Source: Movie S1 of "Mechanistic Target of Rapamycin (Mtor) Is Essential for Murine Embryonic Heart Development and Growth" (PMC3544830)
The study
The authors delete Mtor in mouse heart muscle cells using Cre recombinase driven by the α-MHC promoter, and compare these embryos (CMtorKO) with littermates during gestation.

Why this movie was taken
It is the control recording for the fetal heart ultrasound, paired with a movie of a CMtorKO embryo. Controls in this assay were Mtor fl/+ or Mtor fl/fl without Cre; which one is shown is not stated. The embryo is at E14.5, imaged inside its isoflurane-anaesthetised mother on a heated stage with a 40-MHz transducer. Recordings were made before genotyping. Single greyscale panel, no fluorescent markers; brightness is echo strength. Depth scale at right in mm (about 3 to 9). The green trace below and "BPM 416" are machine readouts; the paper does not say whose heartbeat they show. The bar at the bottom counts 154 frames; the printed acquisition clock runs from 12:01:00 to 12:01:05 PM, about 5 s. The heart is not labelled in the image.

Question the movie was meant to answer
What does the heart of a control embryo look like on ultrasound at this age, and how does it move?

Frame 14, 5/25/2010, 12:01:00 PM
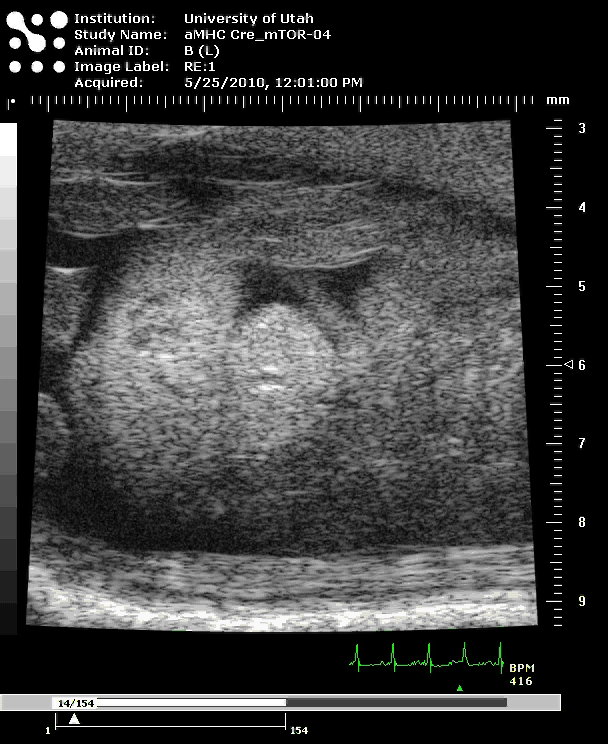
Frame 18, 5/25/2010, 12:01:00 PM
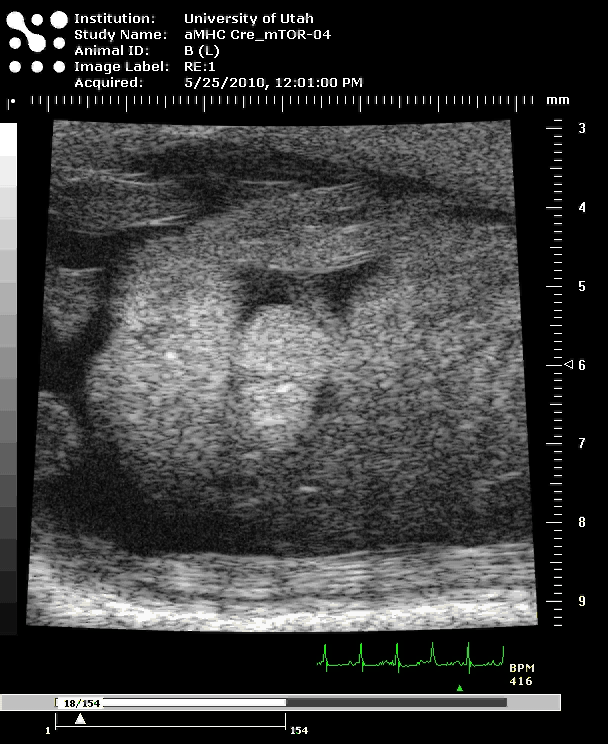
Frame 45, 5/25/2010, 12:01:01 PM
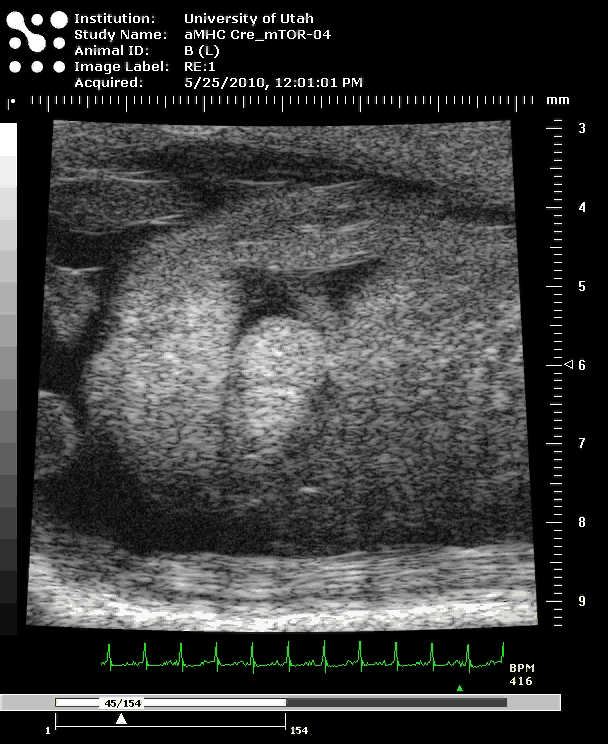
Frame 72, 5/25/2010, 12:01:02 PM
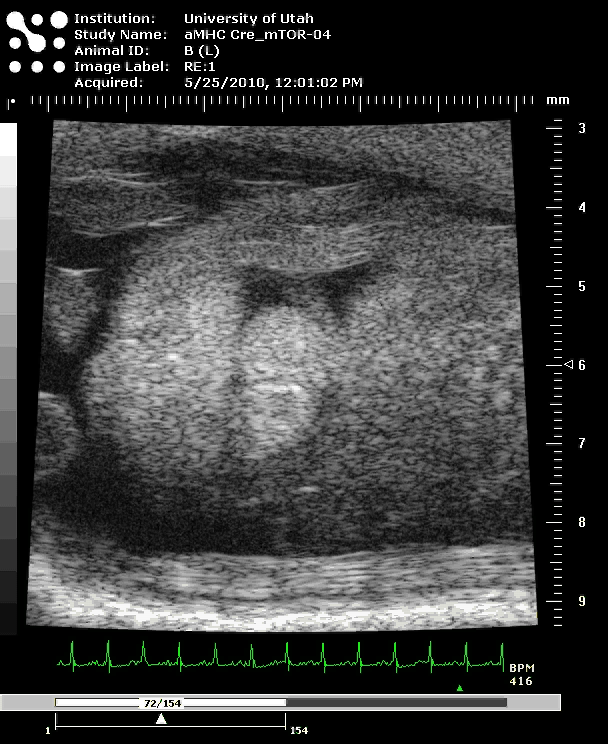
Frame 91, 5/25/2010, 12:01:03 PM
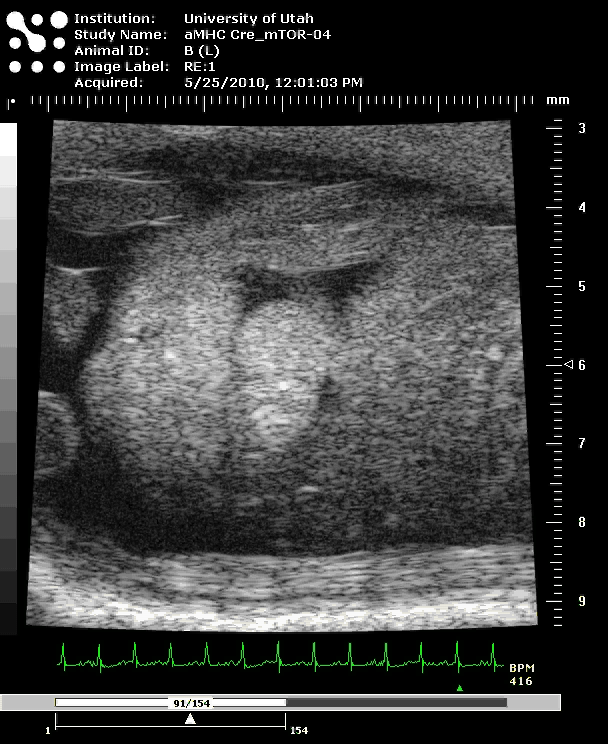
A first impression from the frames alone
Grouped beating with dropped beats that keep to one underlying clock. Frames and kymograph show surface peaks near frames 16, 23, 32, 49, 56, 65, 74, 90, 97, 105, 122, 130, 138 and 154 (about 1 frame error). They form groups of 3, 4, 3 and 3 beats, and a fifth group begins at the end. First beats of successive groups are about 33, 41, 32 and 32 frames apart. One slot of about 8.1 frames (0.26 s) therefore explains everything as 4:3, 5:4, 4:3 and 4:3 patterns, and each pause is close to two slots. The kymograph's inner bright line also lies flat in the pauses, so no quick filling is seen at the missed time. Inference: the pacemaker keeps time and its impulse fails to leave or activate the atria, as in sinoatrial exit block. A blocked premature beat or simple sinus slowing would be less likely to keep this spacing. In ordinary atrioventricular block the atrial push should remain. A grouped rhythm is not expected in a control and is not mentioned in the background. Isoflurane, immature conduction or an individual defect could each cause it.

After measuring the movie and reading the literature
A "normal" fetal mouse heart skips beats
In a five-second ultrasound movie that its authors describe as a normal heart, one unborn mouse's heart beats in groups of three or four with a pause about two beats long between groups; the visible chamber does not swell during the pauses, and the recording cannot show why.

What cannot be said comes first: this recording shows no atrial movement, flow or fetal ECG at the missed beats, so mechanism and cause are untested. What is seen is one control embryo whose heart skips.

The legend calls the movie "a normal contracting heart". Timed by the steadily scrolling ECG, the heart makes 14 beats in groups of 3, 4, 3 and 3, with a fifth group starting as the movie ends. Beats within groups come every 255 ms; four complete pauses last 508-568 ms. A second onset method agrees, with pauses 2.06 rather than 2.13 times the short interval.

The main hazard is the mother's breathing, which moves the embryo out of plane about every 17 frames. It does not make the pauses: 5 of 5 missed slots lie between breaths, where heart movement is close to that of still tissue, while four beats in equally quiet frames move it at least three times more. Nor does it make the beats: the ventricle is small in some breaths and large in others.

Each beat begins with a quick swelling, then slower shrinkage. In six breaths an upper-right lobe, probably an atrium, is full just before the beat and vanishes as the ventricle swells. The swelling is therefore probably filling by atrial contraction, which dominates inflow in fetal mice (PMC3951091). No swelling at a missed slot argues against atrioventricular block and points to a fault at or above the atrium. This is inference: the lobe refills too quickly for the next breath to show whether it had contracted.

The first reader's "one clock" is not secured. A 262-ms slot fits to 18 ms and beats random pauses (1.4%). But a pacemaker that resets and pauses for a roughly constant time fits as well in 35% of simulations, and three of four pauses run long. Sinoatrial exit block and sinus pauses are about equally likely; blocked early atrial beats remain possible. None of 9 breath-nearest slots was missed, but shifting the breath train reproduces this in 14% of positions.

The one other movie, a CMtorKO embryo, beats slowly (113/min) and regularly. With no second control, frequency is unknown.

The paper reports only mean rates. Dropped beats are familiar in human fetuses; nine searches found no match in control mouse embryos. This is a real, unreported single example of a known kind of arrhythmia. Pulsed Doppler of inflow and outflow would settle the mechanism.

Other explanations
Sinus pauses without a preserved clock (about 35%, equal to or ahead of exit block): for, constant-length resetting pauses fit the timing in 35% of simulations and three of four pauses run long; against, nothing decisive.
Blocked premature atrial beats (about 15%): for, atrial ectopy is the commonest human fetal irregular rhythm (PMC8201238, abstract) and an early atrial beat out of plane would be invisible; against, no early ventricular movement is seen, and sinus reset usually gives a pause under two cycles (established knowledge), whereas the mean here is 2.06-2.13.
Second-degree AV block (about 10%): for, the atrium is not seen at missed slots and "swelling is filling" is inferred; against, the ventricle neither swells nor stays full.
Remainder: other or mixed mechanisms and error.
Maternal-breath coupling as a modifier: 0 of 9 breath-nearest slots was missed and the pause (16.9) is close to the breath period (17.2); shifting the breath train gives the same in 13.6% of positions. Not established, not excluded.
Respiratory plane artefact (under 5%): 5 of 5 missed slots and at least four beats are in quiet in-plane frames.
Anaesthesia, temperature, hypoxia or an individual defect as cause: not testable here.

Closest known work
PMC3951091 (opened in passages) is the nearest in animal and method: normal mouse fetuses under isoflurane on a VisualSonics machine, 148 +/- 6.1 bpm at 14.5 dpc, A wave larger than E. The passages returned for arrhythm, irregular and heart rate describe no grouped or dropped beats. Here the mean is 175/min with a slot rate near 229/min.
PMC12905712 (opened in passages) is the nearest in pattern: adult human sinoatrial Wenckebach with grouped beating, and the criteria for type II. It differs in species, age and ECG proof; our intervals do not shorten before a pause.
PMC8201238 (abstract opening only): human fetal arrhythmias, irregular rhythm mostly atrial ectopy and benign.
PMC3403126 (abstract opening only): blocked atrial bi/trigeminy in a human fetus.
Left as new: one control mouse embryo at E14.5 with grouped beats, in a recording published as normal. Nine searches of open PMC titles and abstracts found no match, which is a limited search.

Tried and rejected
Rigid tracking of body tissue found almost no shift, because speckle changes out of plane; correlation to a reference frame was used instead. A first onset detector misplaced one beat (99.2 for 102.6) by picking up a breath, so the fit and null fraction in a check are discarded; corrected in a check and checked by a second method in a check. Surface peaks suggested unequal intervals (7, then 9); onsets make them nearly equal. Maternal ECG phase of beats is scattered. The lobe seen in breaths was tried as a direct test of atrial silence and failed, since it refills within about 4.6 frames. The clock was tested against a resetting pacemaker and not distinguished from it. KO movie: only a weaker 8.2-frame peak at the same walls, as a harmonic would give, so no evidence of 2:1 block.

